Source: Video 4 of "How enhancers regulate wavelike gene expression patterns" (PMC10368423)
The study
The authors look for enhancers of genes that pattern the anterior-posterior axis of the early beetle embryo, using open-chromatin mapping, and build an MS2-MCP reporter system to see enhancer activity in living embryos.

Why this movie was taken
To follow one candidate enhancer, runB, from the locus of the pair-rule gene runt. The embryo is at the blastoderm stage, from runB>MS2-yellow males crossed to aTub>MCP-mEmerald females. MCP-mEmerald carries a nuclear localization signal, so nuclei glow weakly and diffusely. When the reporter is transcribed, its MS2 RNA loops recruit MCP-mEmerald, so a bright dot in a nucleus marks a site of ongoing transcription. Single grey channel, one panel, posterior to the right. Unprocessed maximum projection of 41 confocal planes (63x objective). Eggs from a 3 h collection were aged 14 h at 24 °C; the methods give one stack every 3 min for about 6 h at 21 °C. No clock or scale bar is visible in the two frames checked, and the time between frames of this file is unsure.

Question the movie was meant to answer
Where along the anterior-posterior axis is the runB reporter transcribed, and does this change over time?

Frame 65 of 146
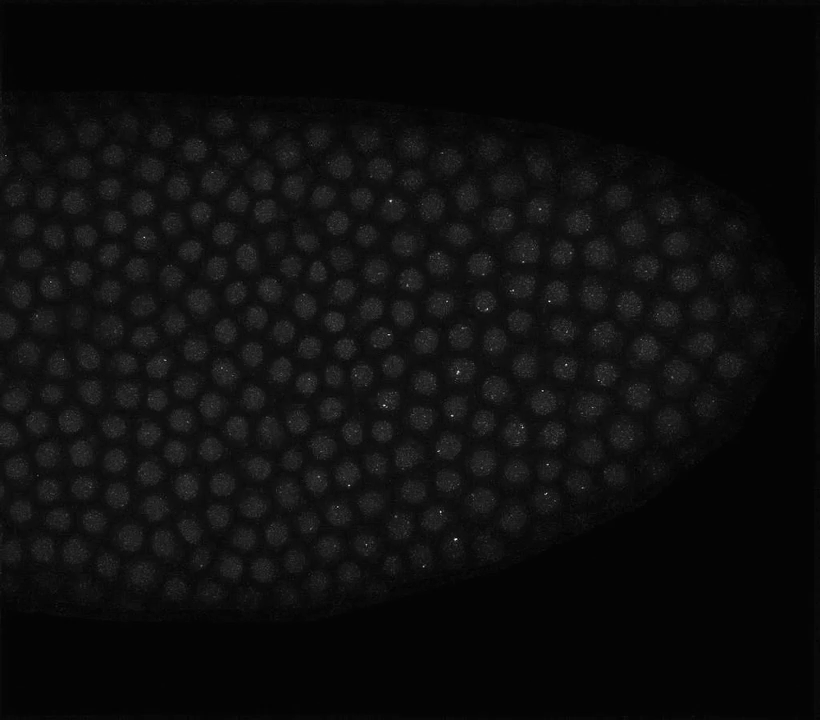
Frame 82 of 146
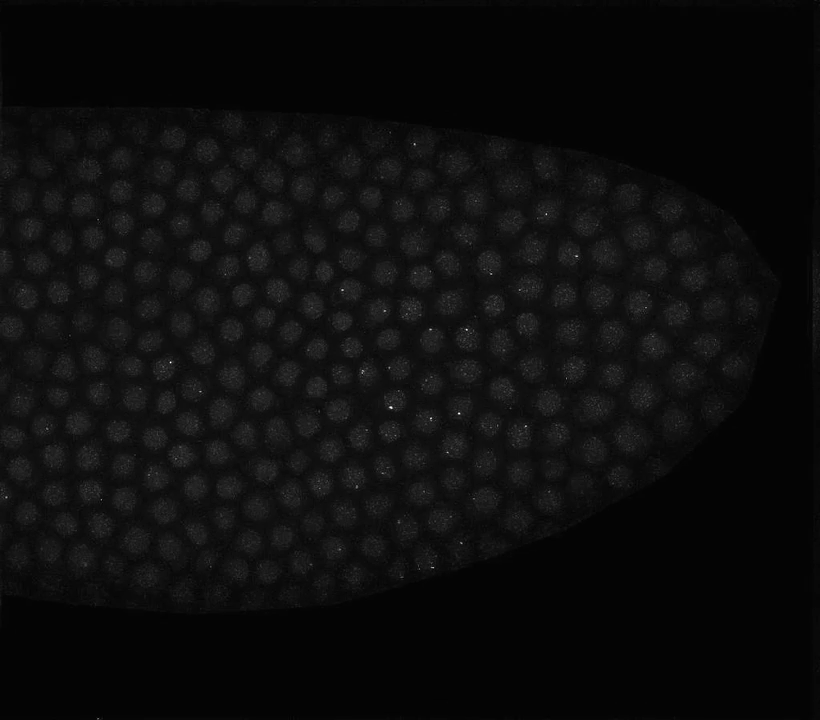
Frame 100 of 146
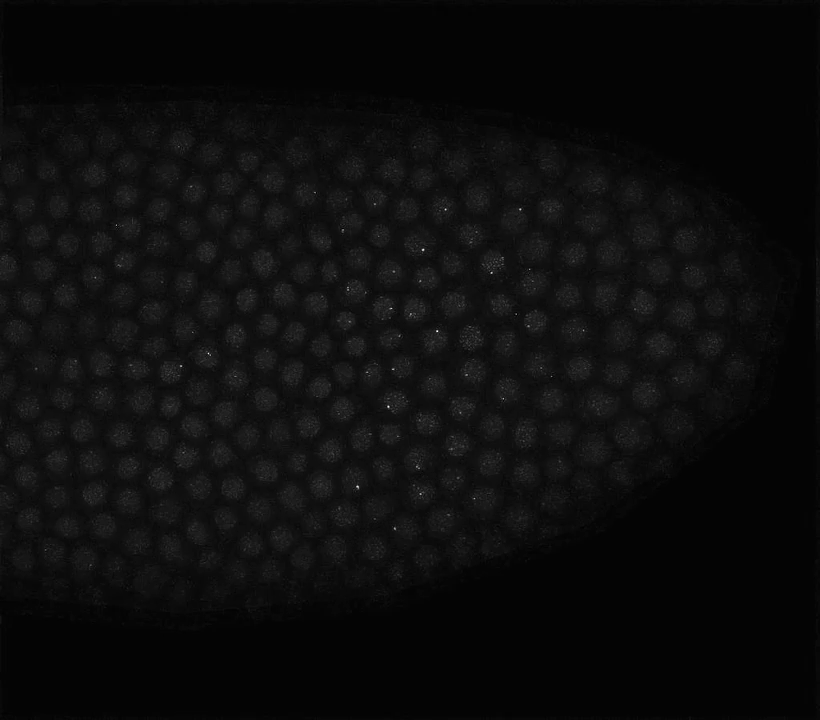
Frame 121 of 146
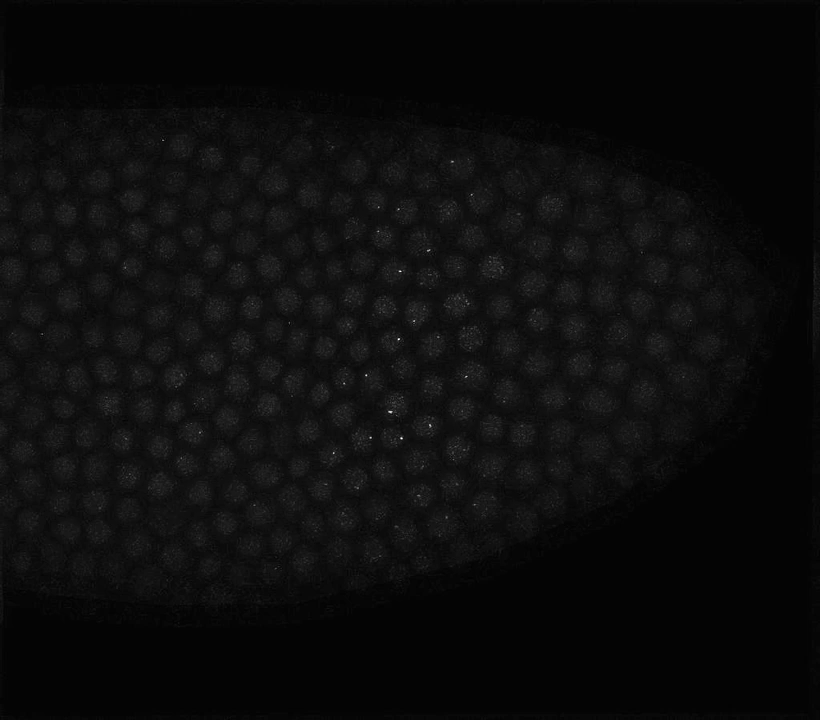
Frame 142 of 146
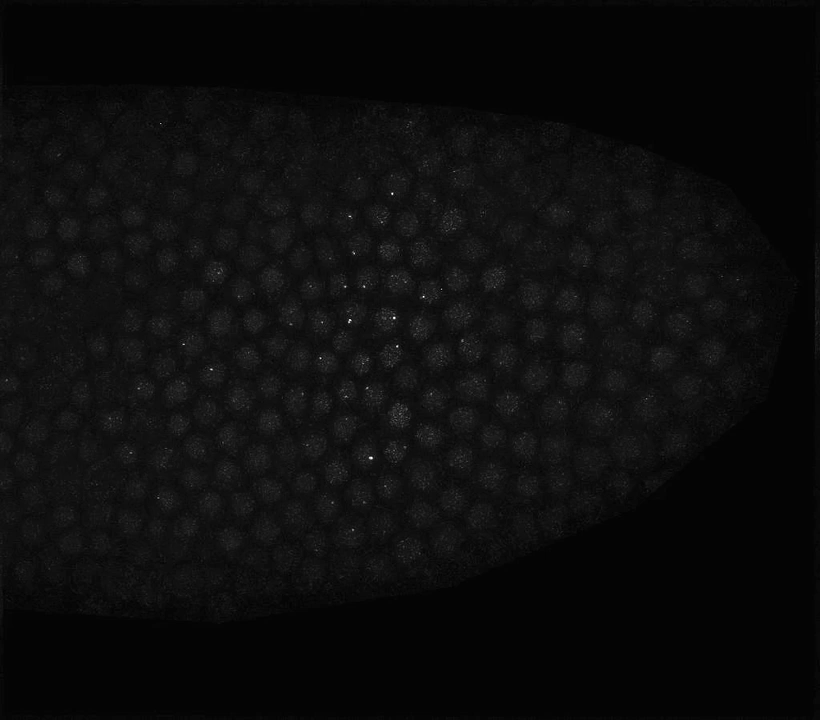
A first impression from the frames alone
Nuclei that have transcribed runB stay brighter and granular after the dot is gone, like a tail behind the wave. Frames: one midline nucleus has a strong MCP dot around frames 81-89. It becomes granular with only a weak dot around frames 93-97, regains the dot from about frame 100 to 133, and is bright and granular without a strong dot at frame 142. A nucleus behind the band shows sharp dots at frame 93, then stays speckled without a strong dot through about frames 105-133, while nuclei anterior to the band stay smooth and dim. Knowledge: MCP with a nuclear localization signal binds MS2 RNA wherever that RNA is, not only at the gene. Inference: released yellow RNA is held in the nucleus, or leaves slowly, so the granules record recent firing. The same images could then give both live transcription (the dot) and recent output (the granules). It also warns that NLS-tagged MCP may hinder RNA export and that faint late specks behind the band need not be transcription.

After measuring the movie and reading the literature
Beetle nuclei stay grainy briefly after reporter firing
In one beetle embryo, nuclei that had recently transcribed the runB reporter kept a faint speckle that faded over a few images, while in one embryo with a second reporter carrying the same RNA tag no such trace was measurable although it fired more.

Said first: no reporter-free embryo, second runB embryo or RNA probe is available, and the one independent embryo that could be tested, hbA, does not repeat the finding (0 of 1).

When a gene carrying MS2 loops is transcribed, nuclear MCP-mEmerald collects at it as one bright dot. The first reader saw nuclei in the runB band that look brighter and granular after the dot has gone, and proposed that released RNA lingers. The movie is 34 different images, each shown about four times. I tracked nuclei and measured grain with the brightest spot masked, against nearby dot-free nuclei.

In this embryo the grain has a direction in time. Over 303 tracks it follows a nucleus's own past dots (0.058) more than its future dots (0.016), and neighbours' dots do not matter. It holds within 232 tracks (0.049 against 0.008). With no dot present it increases with the amount recently fired, and specks are spread through the nucleus. After strong firing it fades over about six to eight images.

Several results narrow this. Diffuse brightness does not change. With strict loss of the dot most grain goes at once, 0.96 to 0.34 (138 events). Weak firers show no clear forward-backward difference. The cytoplasm around the nuclei has a weaker trend of its own. My candidate for the left-behind nucleus is near baseline within a few images, apart from one late rise. Much of the granular look belongs to nuclei still firing on and off.

The simplest reading, about even odds, is that MS2 RNA or MCP clusters built on it remain in the nucleus briefly. That is inference. In hbA, with the same reporter design and MCP construct and 1463 sustained-firing observations against 130, grain follows past and future equally (0.005, 0.007) and strong grain is rare, 3.3% against 25.4%. The same-time term is equal, so the measure works there; diffuse level does not explain the gap. NLS-tagged MCP alone is not enough. Stage, insertion, imaging and individual cannot be separated with one embryo each.

The passages and MS2 figures of the paper do not report the grain; Videos 6-8 were not opened. Nuclear sequestration by NLS-MCP is an established concern (PMC10936773). What is left as new is the firing-related fading grain in one embryo and its absence in another. Faint specks in recently active nuclei of this movie need not be transcription. Single-molecule FISH in age-matched runB, hbA and reporter-free embryos would decide.

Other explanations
1. Weak, moving or split transcription site, or brief bursts counted as grain: about 0.18. For: most grain goes with the dot; dots of 14-20 count as "gone" in some tests. Against: specks spread evenly 3.5-13 px from the brightest spot; dose relation holds with dot below 16.
2. Change in nuclear texture after activity, without reporter RNA: about 0.15. For: absent in hbA, no RNA probe. Against: neighbours at the same wave phase have no effect.
3. Fixed trait (shallow or MCP-rich nuclei): about 0.06. For: future term is above 0 in the between-track fit (0.016). Against: within-track asymmetry, diffuse correction.
4. Codec or blur: about 0.05. For: cytoplasm-ring own-past term 0.031. Against: same-pixel texture correlation 0.005 in granular (160 obs) and 0.014 in plain nuclei (1514 obs); nuclear effect survives ring correction, 0.045 against 0.009.
5. Shot noise or bleaching: about 0.02. For: diffuse signal falls from 22 to 8. Against: same-time neighbour baseline; effect already present in early tps.
6. Other: about 0.04.

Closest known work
Nearest: PMC10936773 (opened; C. elegans). Leaves the NLS off MCP "to avoid aberrant sequestration of mRNAs in nuclei". Same: expected nuclear holding of MS2 RNA by NLS-MCP. Left as new here: a per-nucleus, dose-related, fading grain after firing in one beetle embryo, and its absence in one hbA embryo.
PMC13380965 (opened; fission yeast): strongly nuclear MCP labels cytoplasmic mRNA poorly. No firing history.
PMC10802376 (opened; zebrafish): earlier NLS tandem-dimer MCP aggregated. Relevant to MCP clusters; not tied to past firing in the passages read.
PMC6221364 (opened; fly hb): some MCP aggregates late in nc13, dimmer and more spread than true spots. Not tied to past firing in the passages read.
PMC7982776 (opened; fly protocol): subtracts nuclear background as unbound MCP.
PMC10368423 (opened): source, not reported in what I read.
PMC8796374 (abstract only): dot signal persists in MS2 traces.

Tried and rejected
- Rank correlation in dot-free nuclei: weak (0.085), replaced by regression and gap curves; reported above because it is the less favourable measure.
- Diffuse brightening: not found.
- Regional wave effect: none from neighbours.
- Codec carry-over: not detected; a small ring effect remains.
- MCP level or bleaching as the reason for the hbA difference: not supported.
- Low power in hbA: unlikely; its interval is narrower and the same-time dot term is equal (0.023 and 0.021). Some hbA dots exceed the cap of 40 used for firing, which may hide differences among the strongest firers.
- Decay time in minutes: not given; Methods say one stack per 3 min for about 6 h but the file has 34 images.
- Not testable here: RNA identity, reporter-free control, z position, second runB embryo.

